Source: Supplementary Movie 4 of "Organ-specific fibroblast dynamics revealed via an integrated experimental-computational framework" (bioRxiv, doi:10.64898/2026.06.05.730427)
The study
The authors culture primary mouse cardiac and lung fibroblasts with different cytokine cocktails, compare their shape, migration, proliferation and collagen matrix, and build a computational model of cells and collagen.

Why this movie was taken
It appears to belong to the live collagen imaging, filmed at high spatial resolution on a confocal microscope. The cells are primary cardiac fibroblasts from adult Col1-GFPtpz mice, grown on gelatin-coated slides with ascorbic acid. Green is GFP-tagged collagen I (alpha 2 chain). Nuclei were dyed with a far-red DNA probe in this assay, but only green is seen in the frames supplied. The caption gives no treatment: the assay used control, proinflammatory (TNF-α, IL-1β, IL-6), anti-inflammatory (IL-10, low TGF-β) and fibrotic (high TGF-β, IL-4, PDGF-D) conditions. As the last of four movies this may be the fibrotic one, but that is unsure. Single panel; printed clock from 48 to 70 hours, 12 frames, so about 2 h apart. No scale bar is seen.

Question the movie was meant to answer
How do the amount, position and arrangement of GFP-tagged collagen I change over time, and how do the cells move meanwhile?

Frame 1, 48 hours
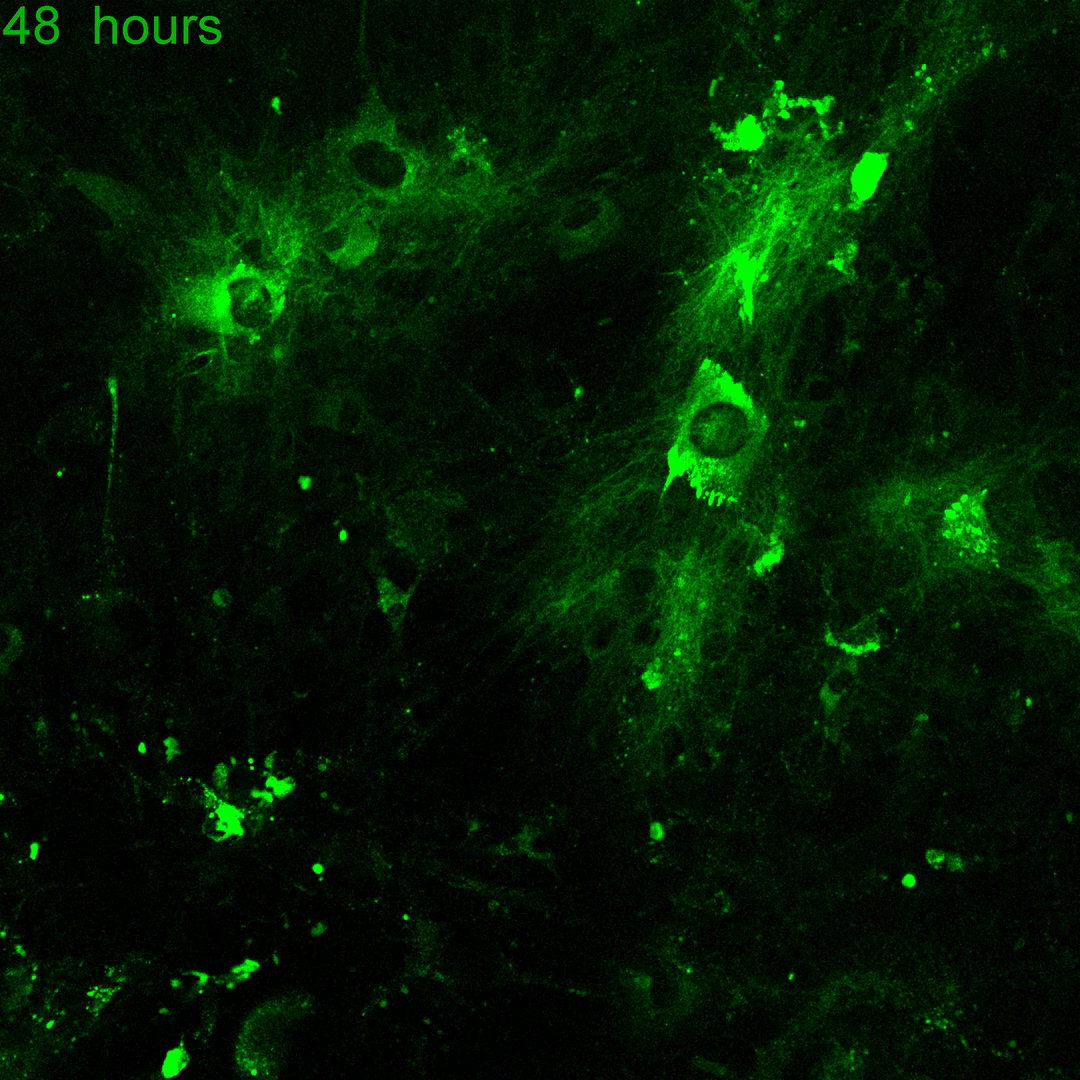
Cardiac fibroblasts are the heart's main collagen makers, and here GFP on the α2 chain lets us follow collagen I from synthesis to matrix. It is known from other work that the chains fold into triple-helical procollagen in the ER, stabilised by ascorbate-dependent hydroxylation. Once exported and trimmed, collagen assembles into fibrils near the cell surface, which cells can pull, align, internalise or degrade. The movie asks how this matrix grows and rearranges as its makers move; the cytokine condition is not stated.

By 48 hours the fibroblasts have already laid down a patchy fibrillar network. Its densest part is a band of roughly parallel fibrils running along the long axis of a strongly labelled cell, while fibrils splay out in several directions around another producer. That strongly labelled cell holds GFP-collagen around an unlabelled nucleus, as expected for an ER-rich pool, with intense finger-like deposits at its edges; these may be secretory accumulations or collagen gathered at adhesions. Other cells appear only as faint cytoplasm around dark nuclei, so collagen content varies widely between neighbours. The compact, intense clumps are ambiguous: aggregated matrix, internalised collagen or remnants of dying cells. One frame cannot show whether local cells built the aligned band or merely follow it.

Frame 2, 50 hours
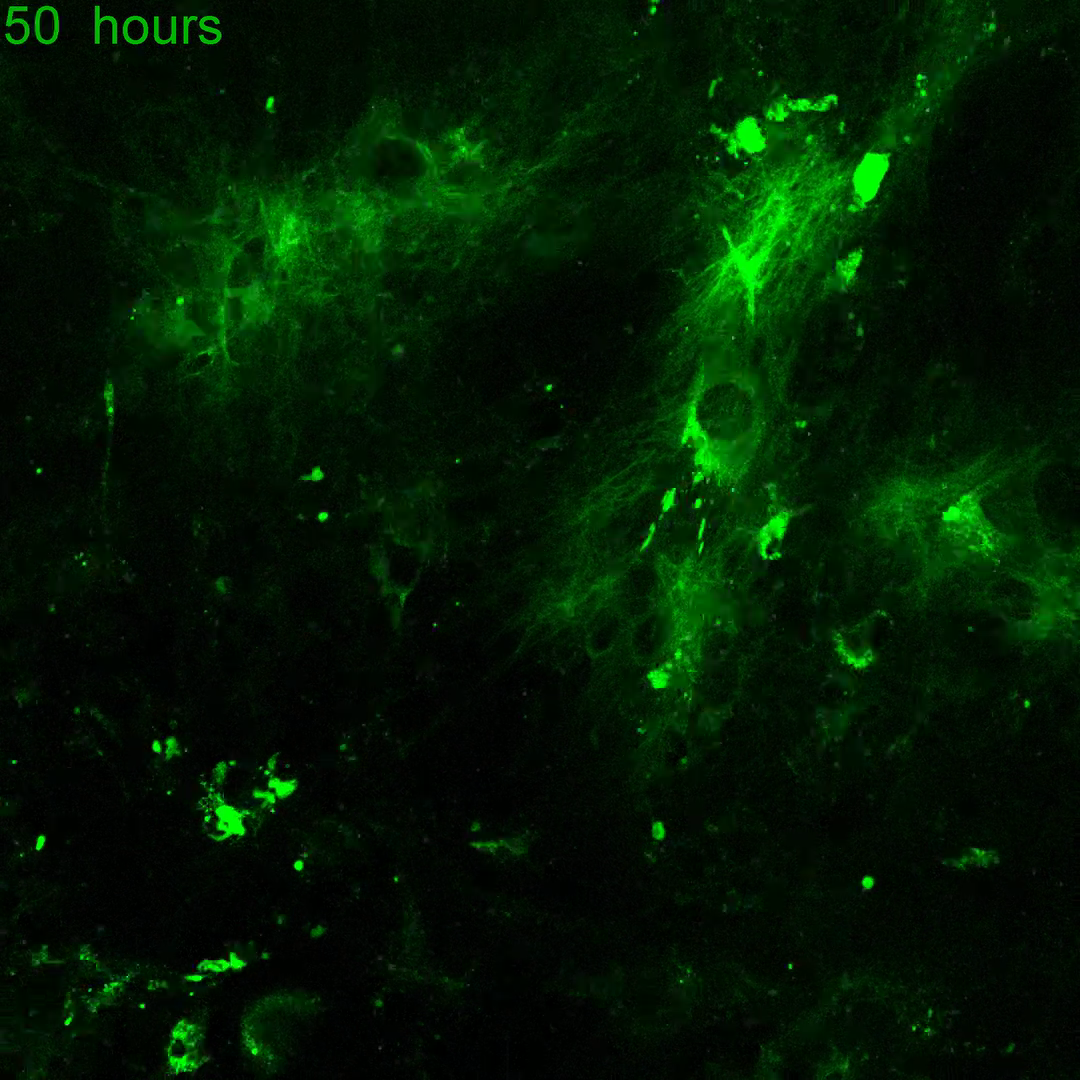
The fibroblasts redistribute their collagen while the fibrillar matrix stays largely in place. In the strongly labelled producer the perinuclear pool fades and the deposit on its upper edge is lost, while separate streaks appear beyond its lower edge, roughly along its long axis. The nucleus shifts less than its own width away from them. Because the streaks lie past the cell's 48-hour margin, simple abandonment by a moving cell does not explain them. A dim process probably reached there and deposited collagen or dragged it along adhesions, so export and pulling both remain possible.

The other main producer also loses its intense perinuclear signal, leaving fibrils around its former position. Emptying by secretion or cell departure could explain this, but fainter cells dim too, so a focus change or bleaching may contribute. One compact clump now forms a ring around a dark centre, perhaps a cell containing collagen rather than free aggregate. The aligned band persists with little clear growth.

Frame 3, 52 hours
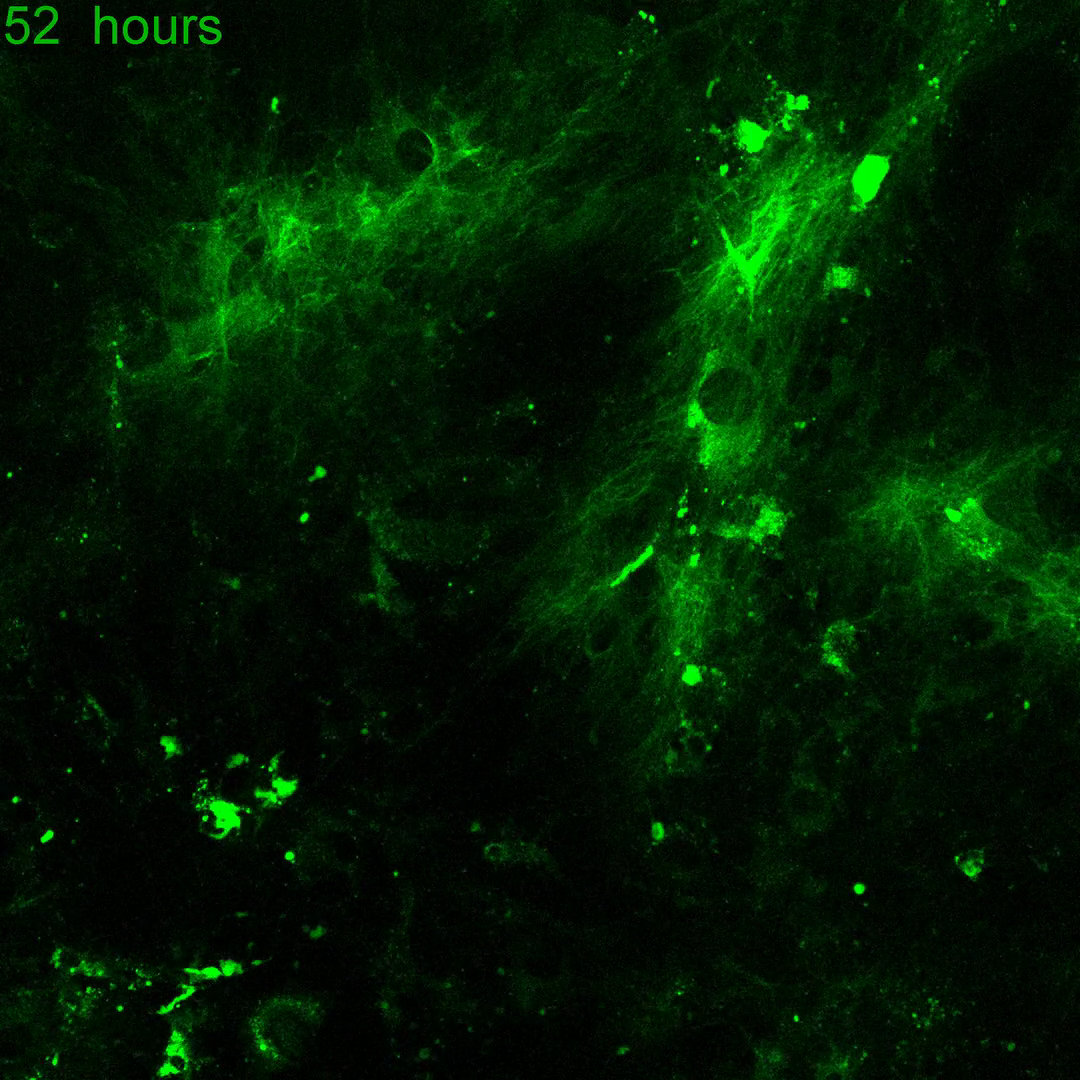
The strongly labelled producer withdraws a little toward the dense band, and collagen rods now lie farther from it. Its nucleus shifts only about a quarter of its width, so withdrawal explains part of the gap, but one side now holds a longer, continuous rod aligned with the fibrils fanning out there, while the other side is reduced to a row of puncta. Outward traction by a dim process, perhaps of a neighbouring cell, could draw collagen into such a rod, but two-hour sampling cannot exclude new deposition.

Along the second network, a sharp curved bundle now borders the dark nucleus of a faintly labelled cell, where the edge was diffuse at 48 hours and sharpening at 50. Collagen is probably being gathered or assembled against the margin of a cell that itself holds little of it.

Several granular clumps shift and change outline. The one beside the producer spreads and extends a process-like arm, favouring collagen carried in or on motile cells, whether newly made or internalised. The large, smooth body beside the dense band barely moves, so it may be inert.

Matrix signal rises by about 7% in the second network and 13% in a third one, which splays from a granular collagen pool at the field's edge, while the dense band and the nearly bare ground do not change. Local collagen addition fits this better than a general brightening.

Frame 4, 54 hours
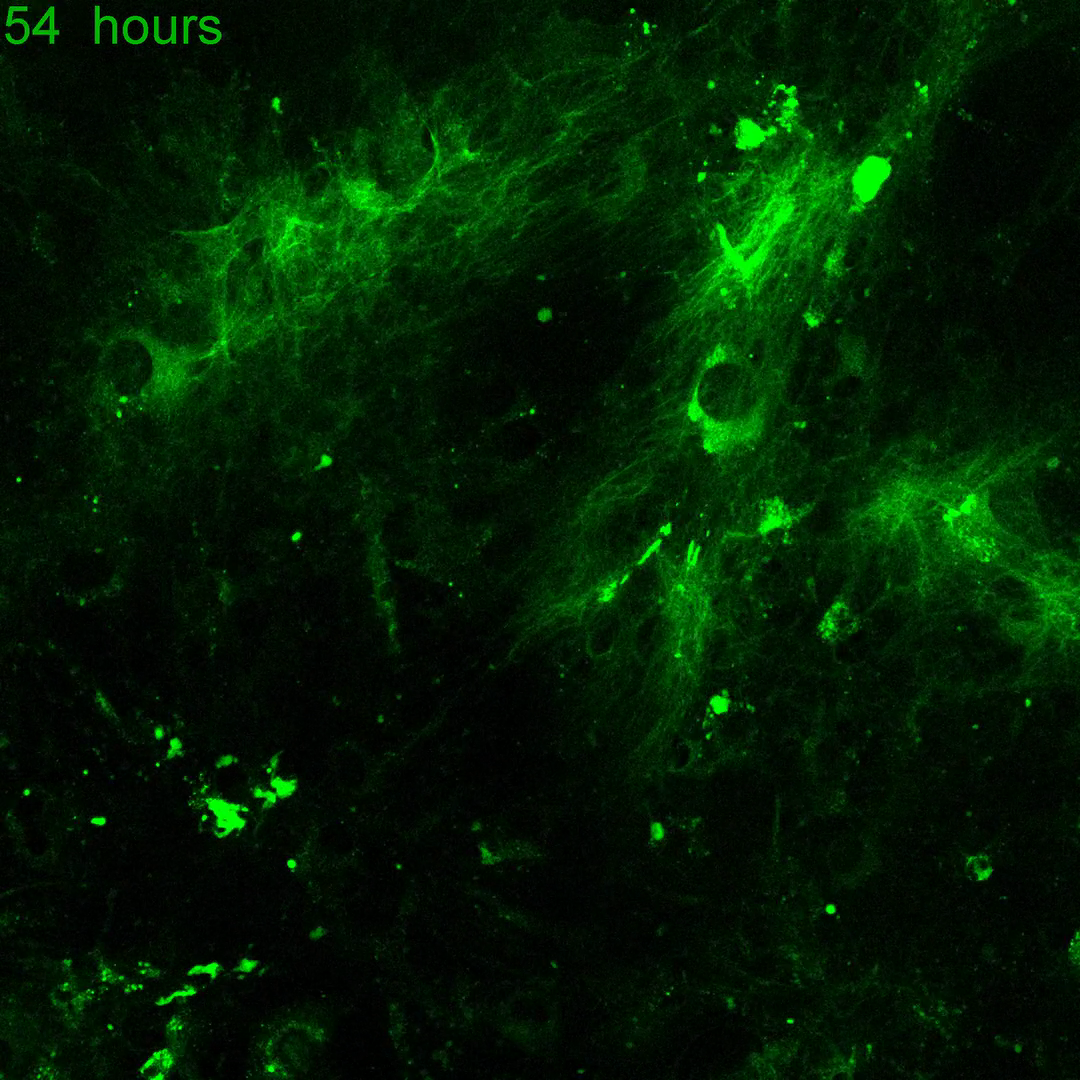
One collagen-producing fibroblast now stands out at the outer end of the second network, its GFP-collagen pool packed against one side of a dark nucleus and joining the existing fibrils. A diffuse patch about two nuclear widths inside the network, which tapered toward this spot at 52 hours, has faded, so this cell probably migrated outward and left its anchored fibrils behind. A rise in synthesis or in-focus signal in a cell already there remains possible.

The strongly labelled producer scarcely moves, but its pool brightens slightly on both sides of the nucleus. Renewed synthesis or slower export would explain this, though the sharper nuclear edge means focus may contribute. The dense band nearby changes little, whereas matrix signal rises by about 10% in the second network and 15% in the third, so collagen addition is uneven across the culture.

Beyond the producer, the rod splits into segments spread along the same line, and the row of puncta gives way to two short parallel rods. This favours local remodelling under tension over steady elongation. Granular clumps keep moving, and the one beside the producer now points an arm the opposite way, consistent with a motile cell carrying collagen.

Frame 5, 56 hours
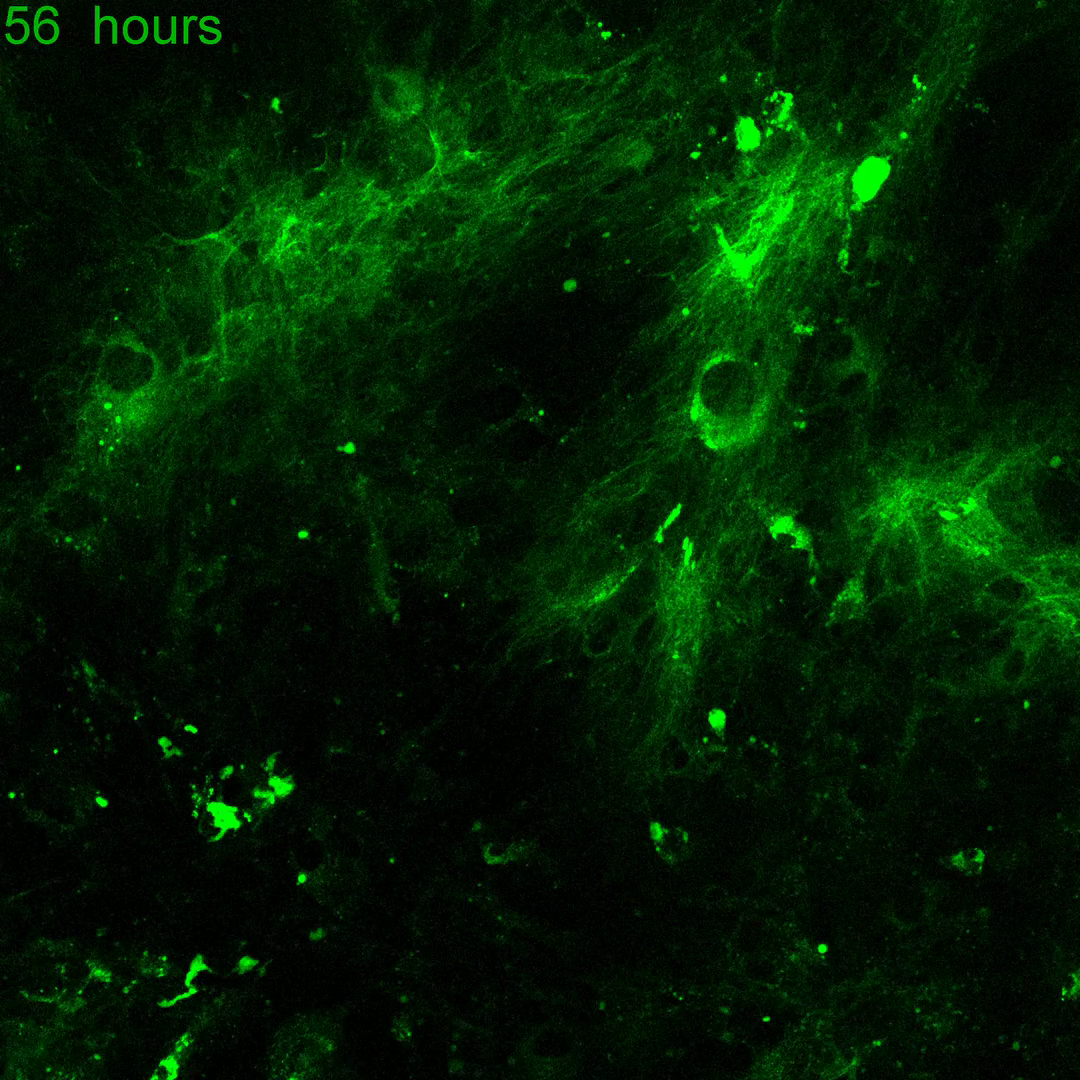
The collagen producers reposition themselves and their intracellular pools while the anchored matrix holds its layout. In the cell at the outer end of the second network, the GFP-collagen pool swings about a quarter turn, from the side facing the fibrils to the nucleus's flank, yet the nucleus hardly moves. Its ER-rich cytoplasm has probably swung round as the cell repolarises, leaving a thin fibrillar link to the network.

The dark nucleus that lay against the curved bundle at 52 hours, and was only a slit at 54, is gone from there, and a faintly labelled cell with a dark nucleus now sits about one nuclear width outside. This is probably the same cell moving off the bundle that formed along its edge, and the bundle stays put behind it. The compact patch farther inside the network also disappears; where it went cannot be told across two hours.

Near the strongly labelled producer, the rod's inner segment lies about two thirds of a nuclear width closer to the cell while its outer segment blurs into fibrils. This weakens the case for purely outward traction and suggests pulling toward the cell or local turnover.

The dense band and most of the second network barely change, but matrix keeps building around the outer-end cell, so any growth is local.

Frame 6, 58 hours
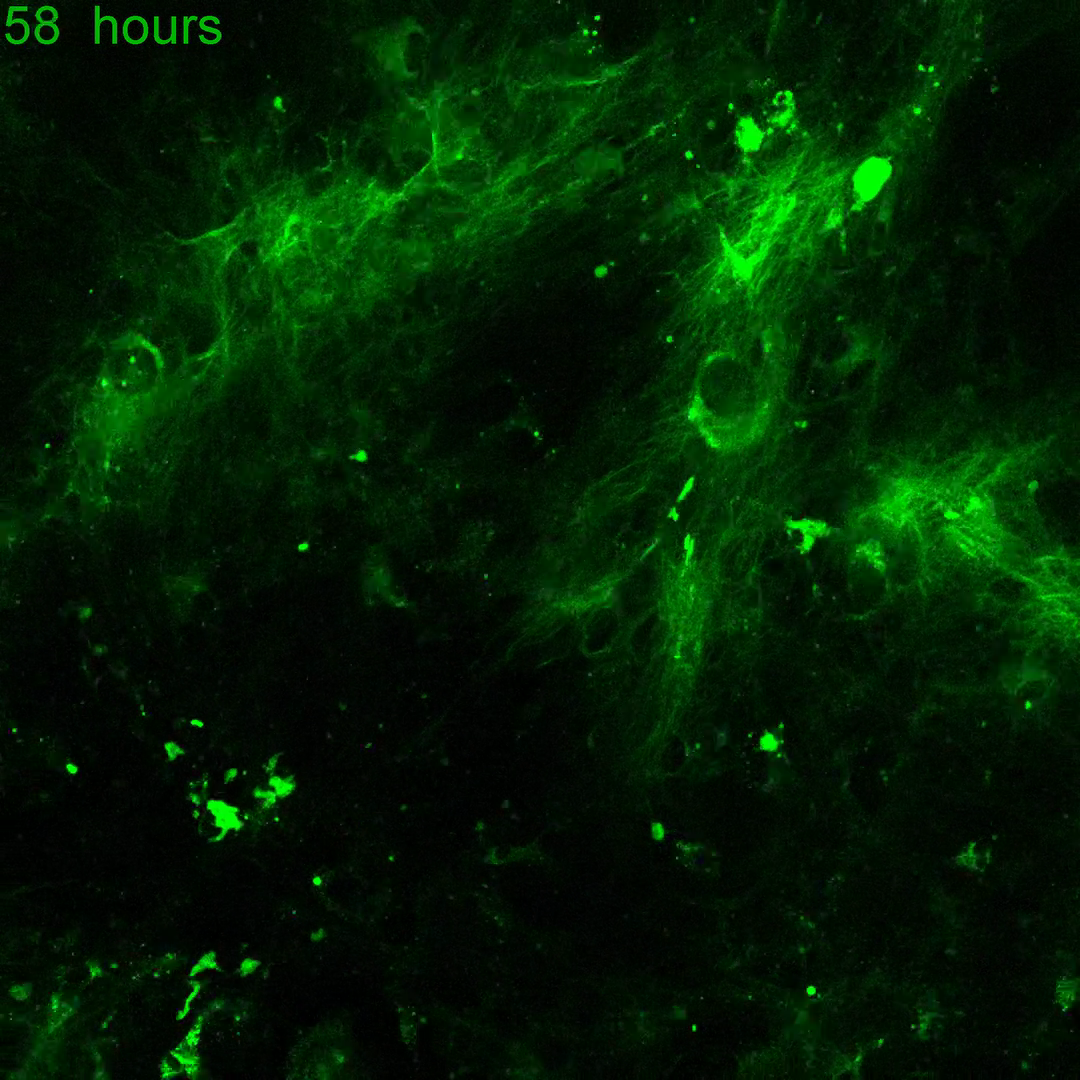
The fibroblasts keep moving through a matrix that largely holds its position. The faintly labelled cell outside the second network travels about a nuclear width farther out, while the curved fibril bundle behind it stays anchored. This strengthens the case for outward migration, though a diffuse patch just inside the bundle may be another cell arriving. Farther along the network, one fibril bundle becomes more distinct and the signal around it rises; cell traction may have gathered it, or collagen may have been added.

The strongly labelled producer hardly moves, yet the nearer rod shifts about half a nuclear width toward it while the parallel rod stays put. Such selective movement argues against whole-field drift and suggests local pulling, probably through adhesions, by this cell or an unseen neighbour.

The granular cell nearby redirects its arm toward the third network. A second granular body, once cupped around a dark centre, has moved over a nuclear width since 54 hours and reaches that network's edge, so more than one collagen-carrying cell appears to be converging there.

In the outer-end cell, a crescent of GFP-collagen brightens along the nuclear edge opposite its main pool, and puncta overlie the nucleus, suggesting vesicle traffic, secretory or endocytic. The dense band shows no clear net growth.

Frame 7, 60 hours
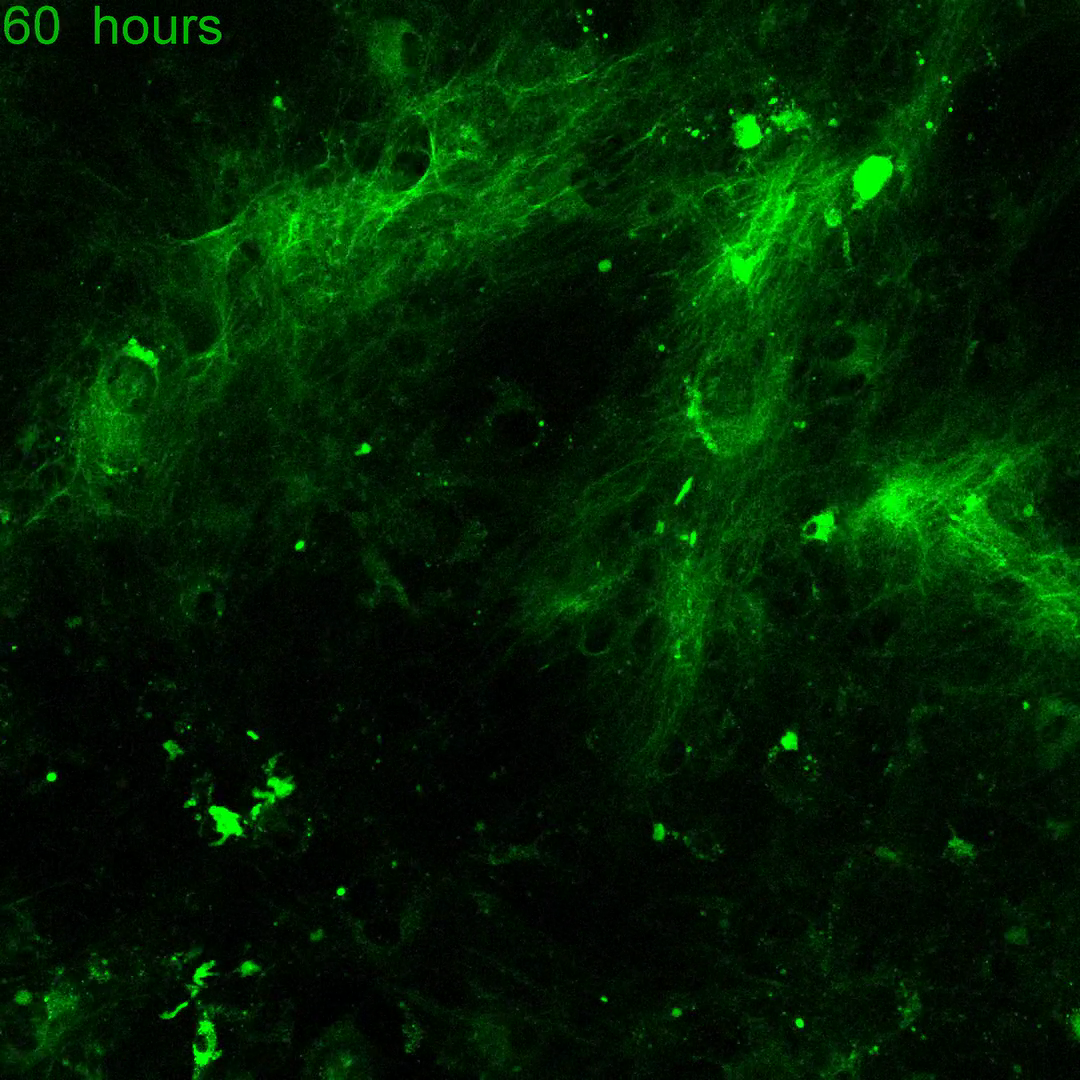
The fibroblasts reshape their collagen pools while the fibrillar network stays put. In the outer-end cell, the crescent that lined one nuclear edge at 58 hours thickens into a dense patch, the larger pool remains on the opposite side, and a thin strand reaches outward from that far end, where a small bright hook of collagen also appears. The patch may be clustered secretory or endocytic vesicles, and the strand a process or newly gathered fibrils. The strongly labelled producer keeps a granular strip along one side, but its blurred nuclear outline makes a focus change possible.

In the second network, the curved bundle now borders a dark, nucleus-sized oval, supporting a cell settling against it. The faint cell outside has stopped advancing.

The nearer rod holds position while the parallel rod shrinks to fragments, suggesting local breakage, uptake or loss from focus. The granular cell retracts its arm and rounds around a small dark hole, perhaps a vacuole. The clump below the dense band, which has travelled more than two nuclear widths since 50 hours with smaller puncta around it, now sits beside a dark nucleus ringed by those puncta. This makes it likely that a migrating cell carries it.

